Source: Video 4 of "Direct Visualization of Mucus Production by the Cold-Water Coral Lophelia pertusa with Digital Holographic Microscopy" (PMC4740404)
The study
The authors keep small living fragments of the coral Lophelia pertusa in flow-through seawater chambers (about 7.5 °C, pumped at about 10 mL/min) and image them unstained with digital holographic microscopy, before and after adding suspended particles (activated charcoal or drill cuttings), live Artemia nauplii, or exposing them to air.

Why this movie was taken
It follows particles close to the surface of a polyp. The caption does not say which particles were added. There are no fluorescent markers. One square greyscale panel with black side bars; in the paper's holograms dark areas are the opaque polyp and light areas the transparent seawater. Red LED light (630 nm), 4x objective, full field about 1.6 x 1.6 mm; no scale bar or clock is printed in the two frames seen. Captured at 1 frame per second, shown at 4x speed. The view differs between the first and last frames; why is not stated.

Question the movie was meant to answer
How do particles near the polyp surface move over time?

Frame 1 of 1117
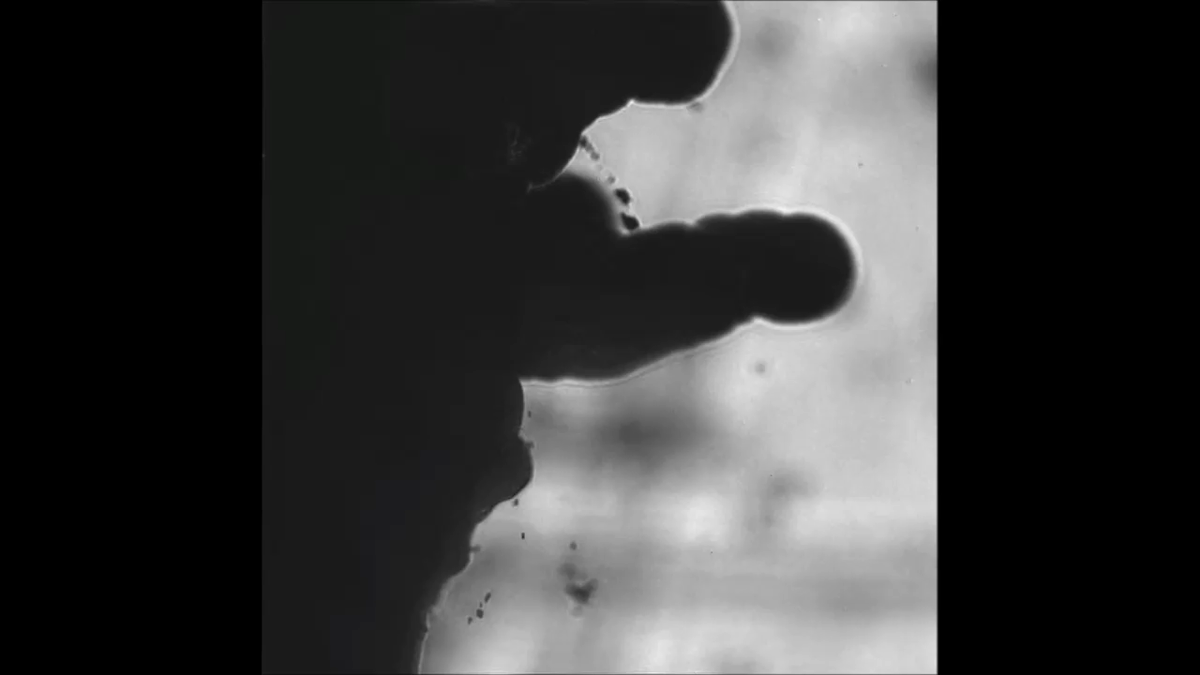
This is the living edge of a *Lophelia pertusa* polyp, a cold-water coral without symbiotic algae that feeds on what it catches. Two blunt, probably tentacular projections extend into the seawater, the complete one about 0.25 mm thick with a rounded tip; its bumpy contour fits the clusters of stinging cells known on coral tentacles. Below it lies the lobed surface of the polyp. The tissue is opaque here, so its cells cannot be seen. In corals generally, gland cells secrete mucus and epidermal cilia drive water and mucus along the surface, which together trap food and clear sediment. The movie tests how these processes, along with the pumped flow, move particles near the polyp.

The tentacle is extended, which suggests a polyp that is not strongly contracted. Particles already span the gap between its base and the neighbouring tissue in a line about 0.2 mm long, the two largest clumps next to the tentacle. Such an alignment suggests a transparent mucus thread holding them, although particles caught passing in a current could line up by chance. Other grains lie on or just off the lower body surface, perhaps held in a mucus layer. If mucus tethers them, they should move together; free particles should drift away separately.

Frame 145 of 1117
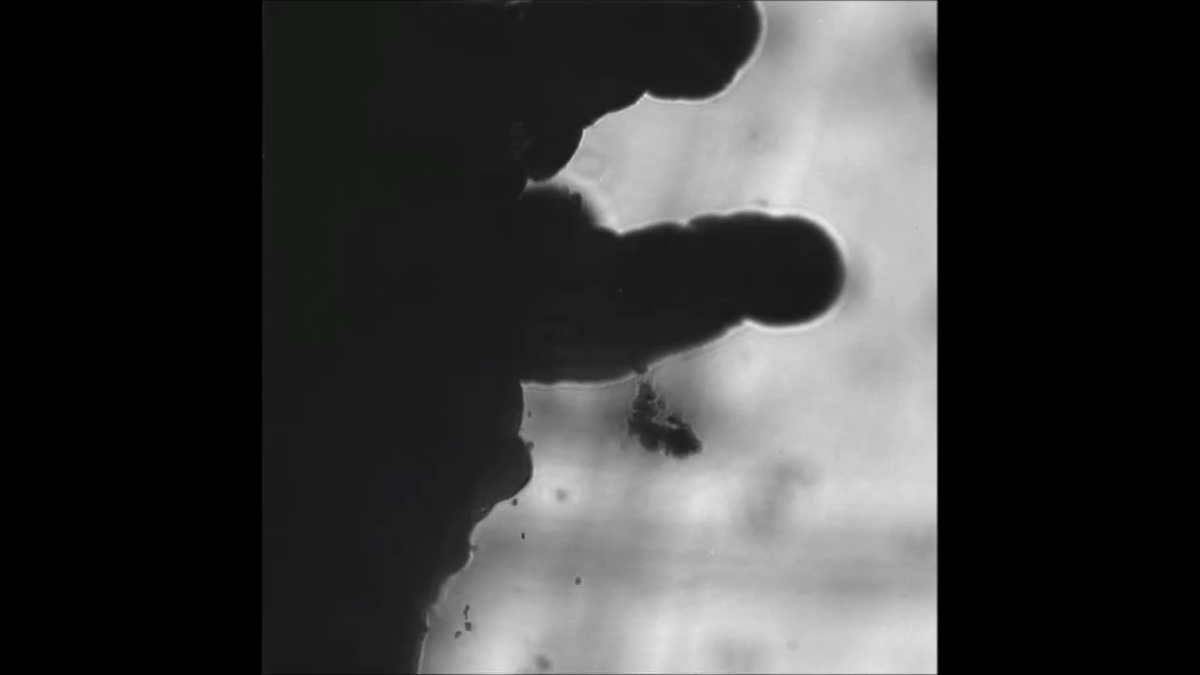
The coral appears to be moving captured particles as one connected load, which strengthens the earlier idea of a transparent mucus thread. The bead-like line slides toward the tentacle base with its order largely kept, and a much larger clump follows the same path before disappearing against the opaque tentacle. Meanwhile a ragged aggregate emerges from the tentacle's opposite side, still joined to it by a narrow, particle-studded stalk. These two clumps, and another aggregate leaving farther down, average about 0.06 mm per 24 frames, but not steadily: the bead line stops near frames 9–25, then resumes, and the separate aggregate, more than 0.9 mm away, slows and speeds up in the same seconds. A fluctuating current therefore probably drives both, whether or not mucus also links the load across the tentacle, where its hidden stretch cannot be followed. The ragged aggregate slows to about 0.04 mm per 24 frames by the end. Cilia or the load's weight could still add to the pull.

The polyp also moves slowly: the upper projection reaches about 0.07 mm farther out and the lower tentacle shortens slightly, probably through muscle acting on its fluid-filled cavity. Neither movement matches the particles' direction, so tentacle motion is unlikely to be dragging them.

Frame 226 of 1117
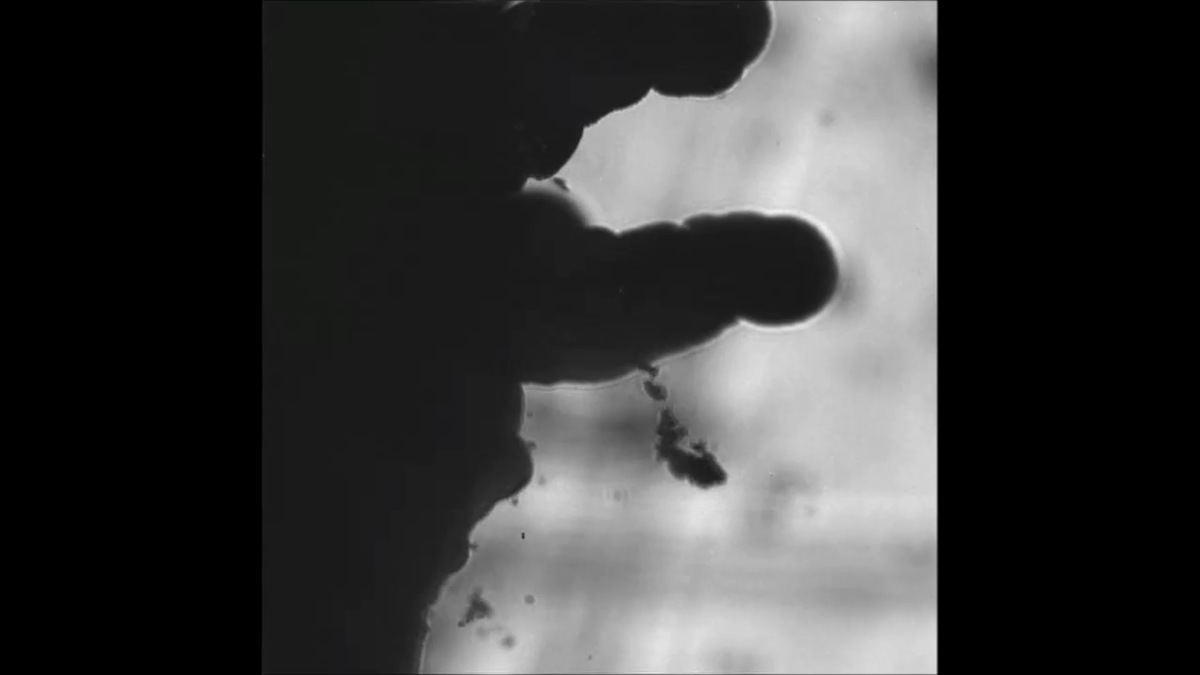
The mucus string still seems to be carrying its load off the tentacle, but much more slowly, and then it stalls. The hanging aggregate keeps its shape and advances about 0.09 mm in the first 60 frames, mostly away from the margin; after about frame 205 it gains no further distance and only swings about 0.02 mm toward the tentacle tip. A second clump, then the beginning of a third, follows it out of the same point on the tentacle's margin, which strengthens the idea of one connected string. The first gap widens slightly, so the probably viscoelastic mucus there may be stretching. New particles also appear in the notch on the opposite side, where the earlier load went in.

Water near the body wall behaves differently. A loose aggregate travels along it toward the tentacle, slowing as it reaches grains that had barely moved, while a single grain curves in toward the tissue. With traffic running in opposing directions, neither weight nor one uniform current explains everything; local eddies or ciliary currents are likely, though no cilia are resolved.

The upper projection keeps extending and the lower tentacle keeps shortening, both only slightly.

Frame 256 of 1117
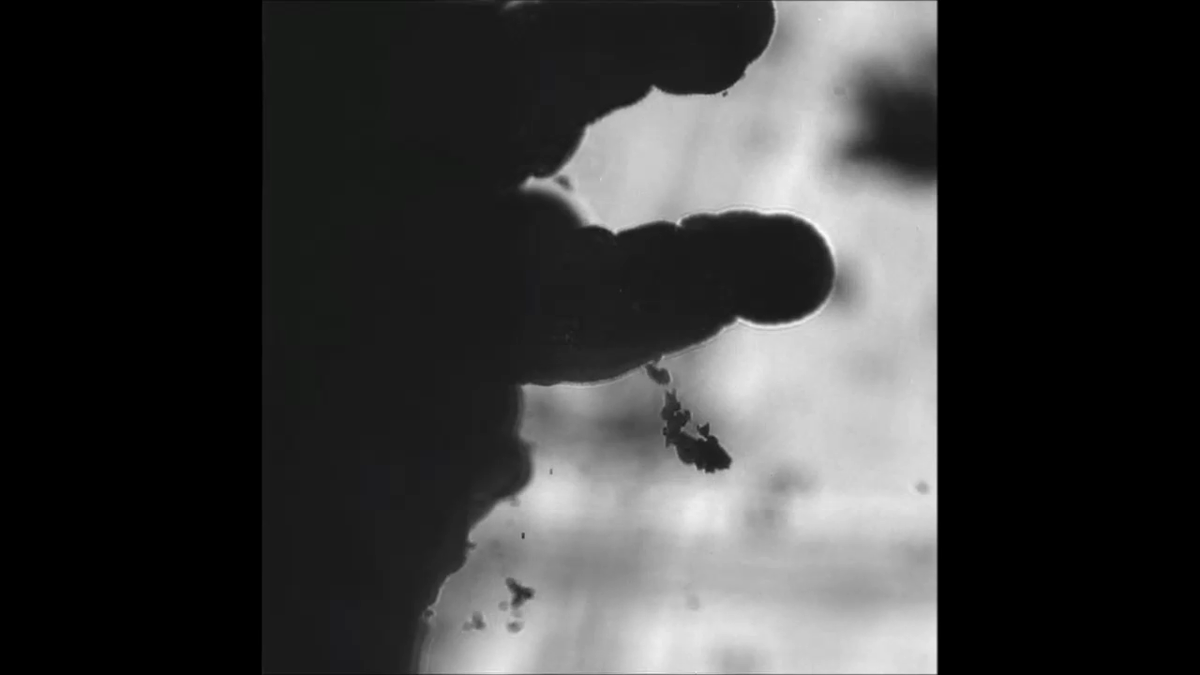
The mucus string has reversed. The hanging aggregate and the clump behind it draw back toward the tentacle together by about 0.04 mm, while the third clump almost disappears into the tentacle's outline. Their order and spacing barely change, as expected of a shared tether. The transport described earlier is therefore not steadily one-way. Elastic recoil of stretched mucus, a change in local flow or renewed pull from the hidden part of the string could explain this. The tentacle shortens by only about 0.01 mm, too little on its own.

Meanwhile a large, out-of-focus body sweeps from beside the lower body wall past the tentacle tip at roughly 0.4–0.55 mm per second, much faster than the string. A free speck seaward of the tentacle drifts the opposite way at about 0.15–0.2 mm per second over the same seconds. That favours a swimming animal, perhaps a nauplius, over a drifting floc, although the blur hides any limbs and water at its depth might flow differently. The tentacle shows no obvious strike or bending, so it was probably not touched. The string's withdrawal starts as the body arrives and continues while it moves on past the tip, in the body's own direction, so its wake may have helped.

Near the body wall, the loose aggregate drifts outward from the tissue, separating from nearby grains, so it is not firmly held.

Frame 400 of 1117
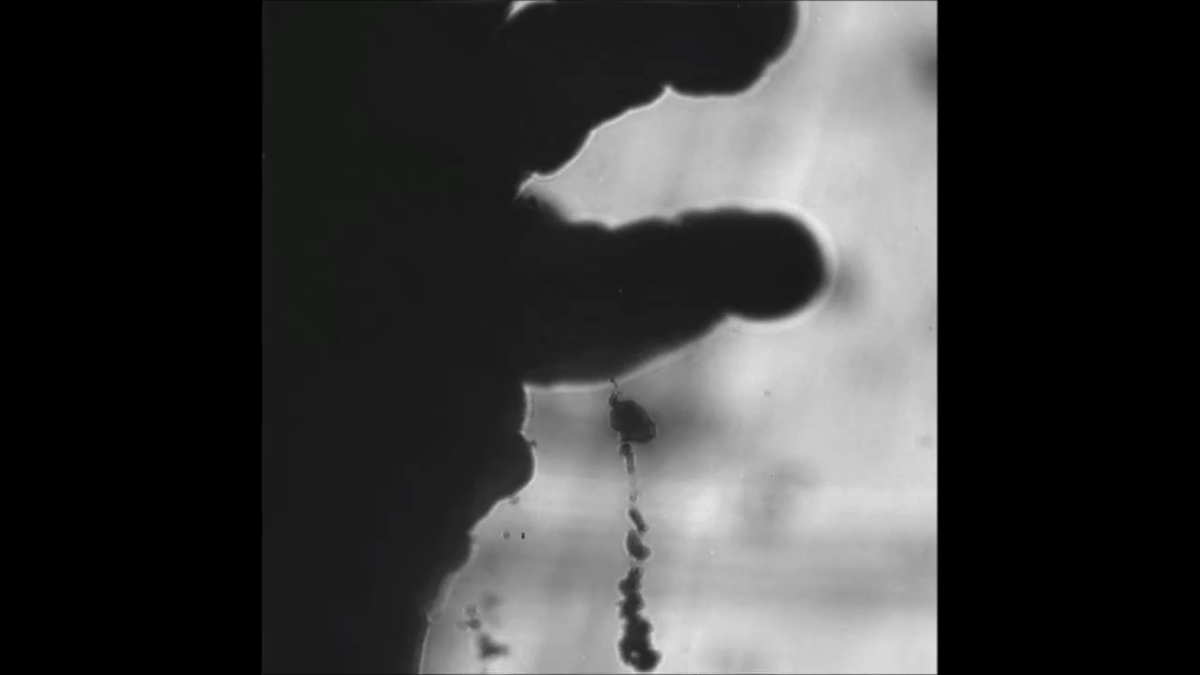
The polyp is shedding its mucus string again, so the recoil was brief. The load restarts slowly, speeds up to about 0.12 mm per 24 frames, then slows, travelling about 0.5 mm in all. A clump about 0.1 mm across emerges behind it, joined by a thin strand of beads and followed by another thread still reaching the tentacle. It may be the large clump that disappeared on the other side earlier, though the hidden passage prevents proof. The string straightens while its exit point slides about 0.1 mm toward the tentacle base, as expected if a tensioned tether is slipping over the surface. Drag or weight on the growing load, or ciliary transport, could pull it.

Near the body wall, the loose aggregate curves away from the tentacle and then back toward the tissue. That looping path supports a local eddy, ciliary or flow-driven.

The upper projection extends steadily by about 0.05 mm; an abrupt focus change at the end makes fine tentacle movement unreliable.

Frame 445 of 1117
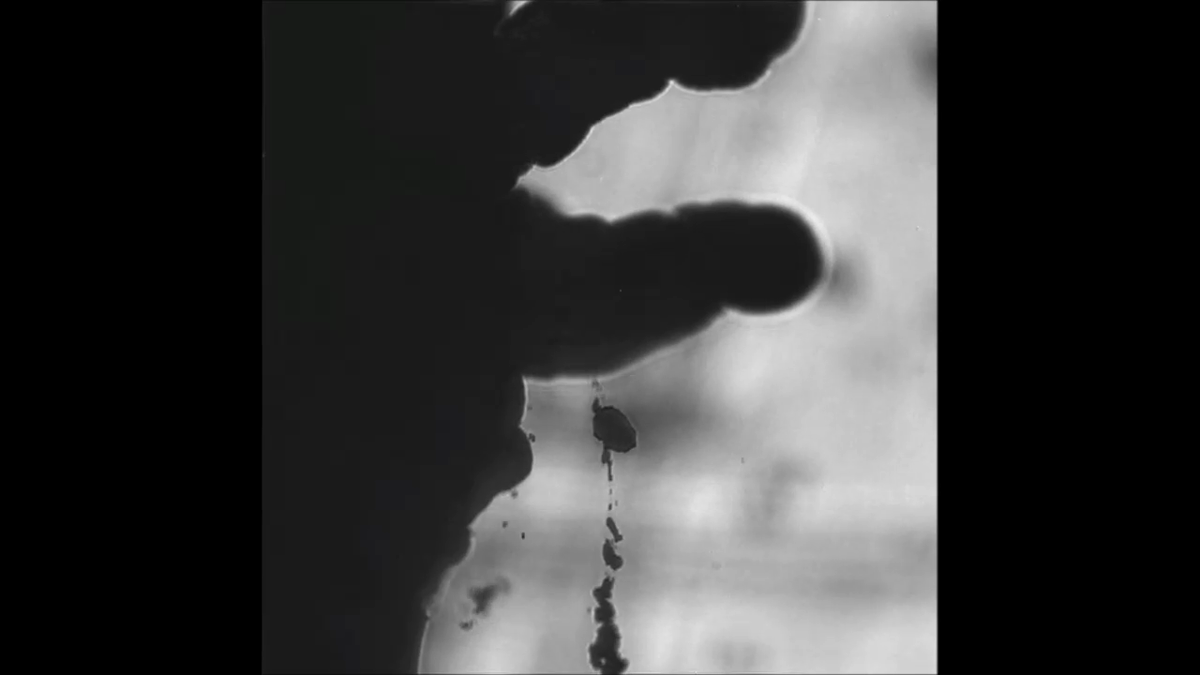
The mucus string has almost stopped shedding lengthwise but still clings to the tentacle. Its large clump moves only about 0.03–0.04 mm farther from the tentacle margin, nearly all in the first half of the interval, then holds that distance. The particle clumps keep their order and nearly their spacing, with narrow, clear gaps between them that a transparent mucus strand could bridge. Drag or weight is probably now balanced by adhesion to the tentacle or by the string's hidden part.

The anchor is not fixed: its exit point slips another 0.04 mm toward the tentacle base, slowing as it goes. The lower clumps shift farther in that direction, so the string swings toward the body wall as well as sliding. A cross-current toward the polyp would explain both; tentacle cilia are a less likely cause of the slip, because the authors report from another movie in this study that they carry particles toward the tentacle tips.

Beside the body wall, the loose aggregate travels toward the tentacle by about 0.1 mm, moving past neighbouring grains. This local current does not carry the string lengthwise. A small late shift of polyp and string together could be specimen or stage movement rather than contraction.

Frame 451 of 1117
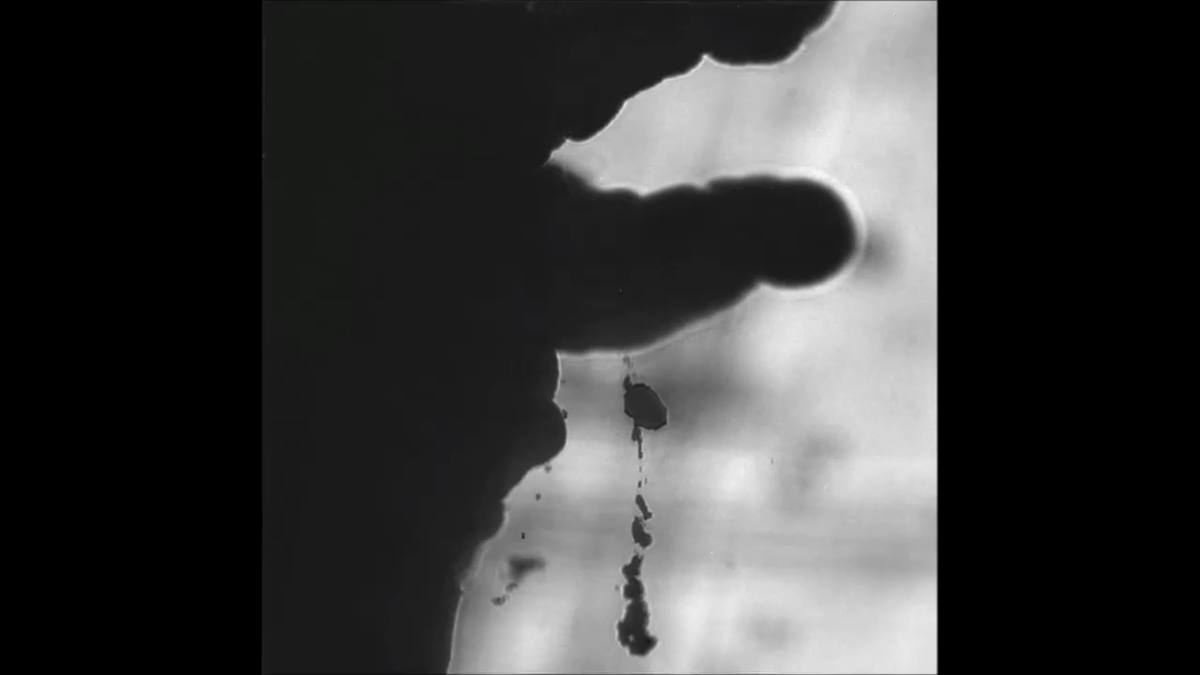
The mucus string and polyp are holding almost still relative to each other. The tentacle, the body wall, the large clump and its trailing clumps all shift together by about 0.09 mm without changing outline, while a dark speck beside the body wall stays put. That points to the chamber or stage being moved, not muscle contraction, and supports this reading of the small late shift noted earlier. The fixed speck probably lies in the optics and is not a grain held by the polyp.

The clumps keep their order and spacing through the shift, and the beaded thread still reaches the tentacle, so the attachment survives. The new view shows the particle load ending in a ragged clump with no visible beads beyond it; a free end is likely, though clear mucus could continue unseen.

Beside the body wall, the loose aggregate moves about 0.02 mm more than the tissue, still toward the tentacle, so the local current probably persists.

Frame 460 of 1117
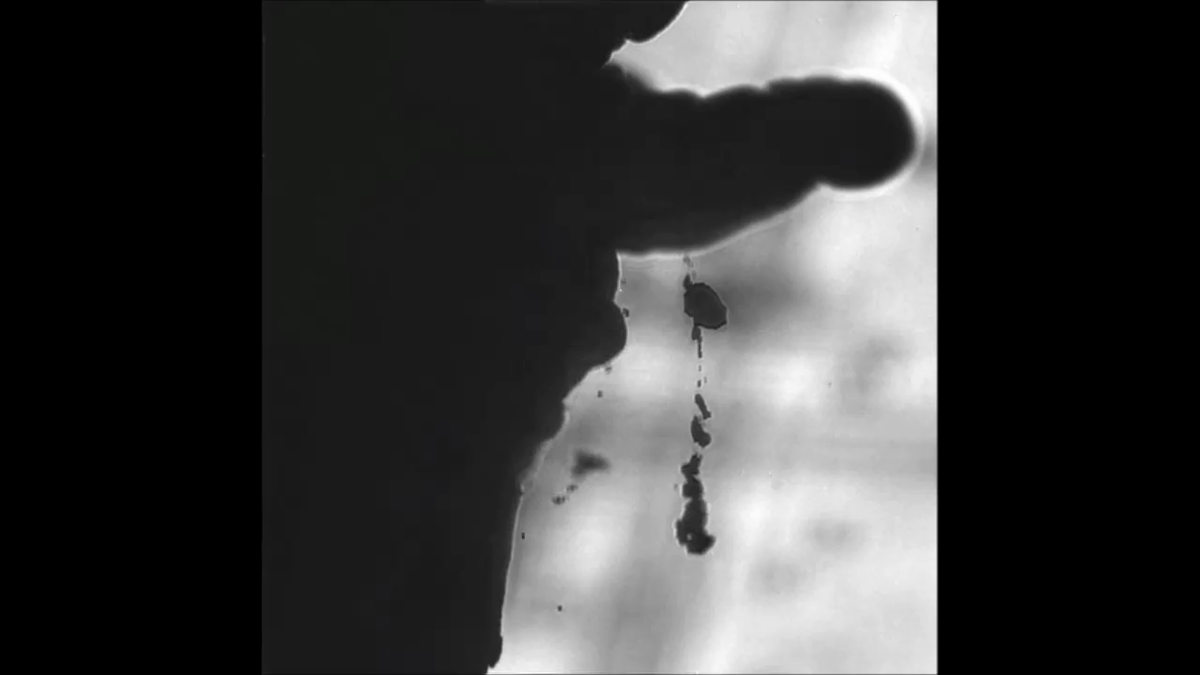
The polyp and its mucus string are still holding steady relative to each other. Tentacle, body wall and every clump shift together by about 0.27 mm, in the same direction as the earlier, smaller jump, while the speck beside the body wall again stays fixed. This is another chamber or stage movement, and it moves most of the upper projection out of view.

The string keeps its order, spacing and short thread to the tentacle, to within about 0.01 mm. Its attachment therefore probably still balances the pull on the load, as adhesion and viscoelastic mucus could do.

The loose aggregate keeps pace with the tissue almost exactly, at most 0.01 mm closer to the tentacle, so the local current there is weak over this short interval. The shift brings more of the lower body wall into view, with a grain lying just off it; one frame position cannot show whether mucus holds it.

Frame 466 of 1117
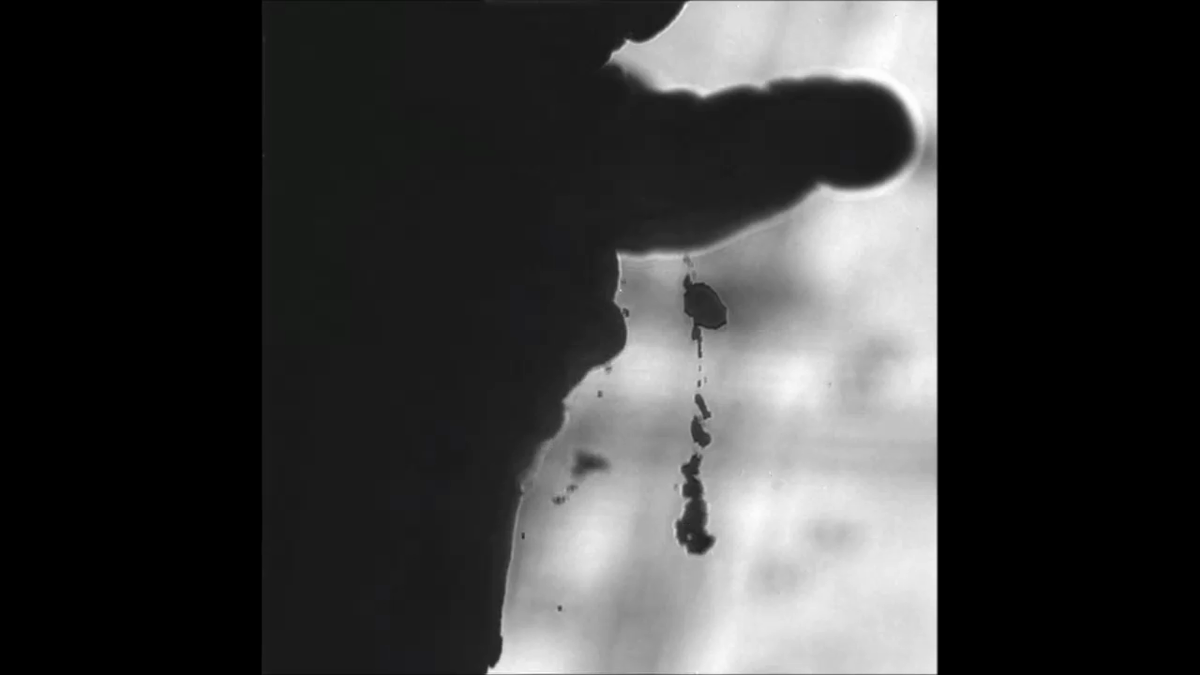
The polyp and its mucus string show no change. The tentacle, the body wall, every clump on the string and the short beaded thread to the tentacle all keep their positions. So do the loose aggregate, the grain off the lower body wall and even the faint specks and blurred bodies in open water.

Because unattached material is just as still as the tethered load, this is probably the same hologram shown again: with one capture per second played at 4x, a few movie frames may span only about a second or less. The stillness therefore cannot show that mucus adhesion is balancing the pull on the load, or that the local current has stopped. The same caution applies to the weak current I inferred in the previous note, since that interval was also very short. The string's attachment to the tentacle remains as last seen, with no sign of slip or breakage.

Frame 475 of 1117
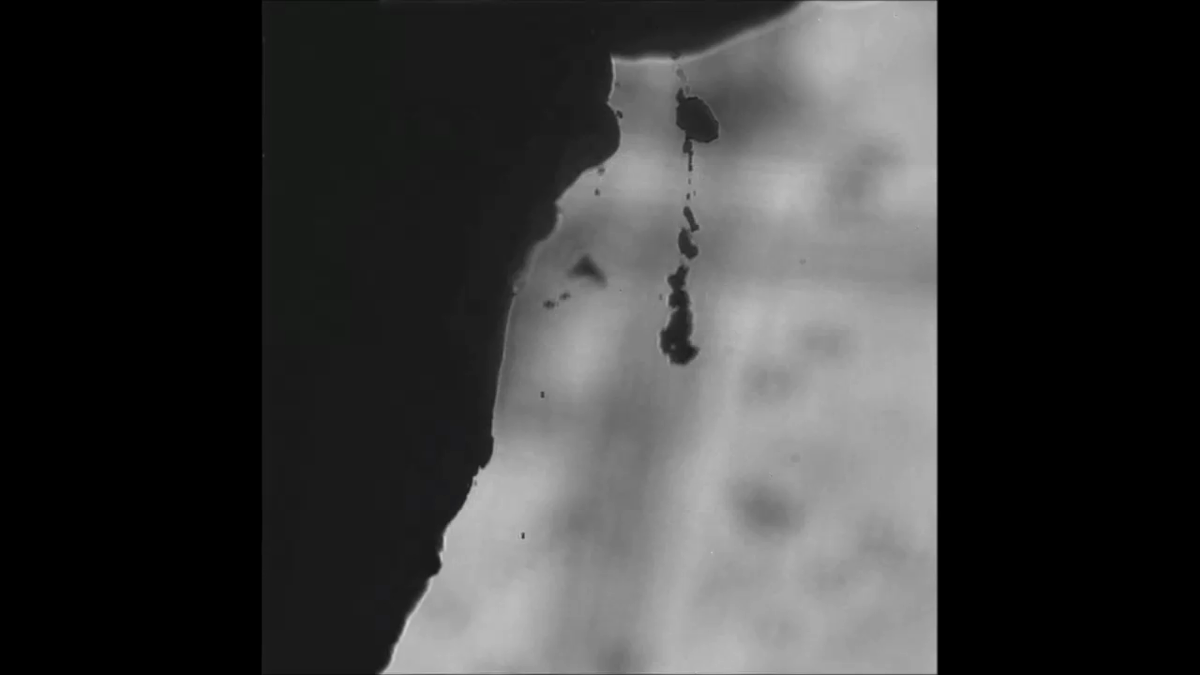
The mucus string is creeping off the tentacle again. The chamber or stage has moved by about 0.46 mm, carrying most of the tentacle out of view, but measured against the tissue the large clump sits about 0.02 mm farther from the tentacle margin, and a new dark bead has appeared at the exit point. This happens early in the interval, followed by no clear further release even though the view shifts by a similar amount again. The string's lower end also swings about 0.02 mm toward the body wall. Slow slip, or stretch in the short mucus thread, could explain the release; disturbance from moving the chamber is also possible.

The grain off the lower body wall moves about 0.05 mm along the tissue toward the tentacle, so mucus does not hold it firmly. The loose aggregate drifts only about 0.01 mm away from the wall, a difference that suggests uneven local currents. The newly exposed lower wall carries no obvious particle layer.

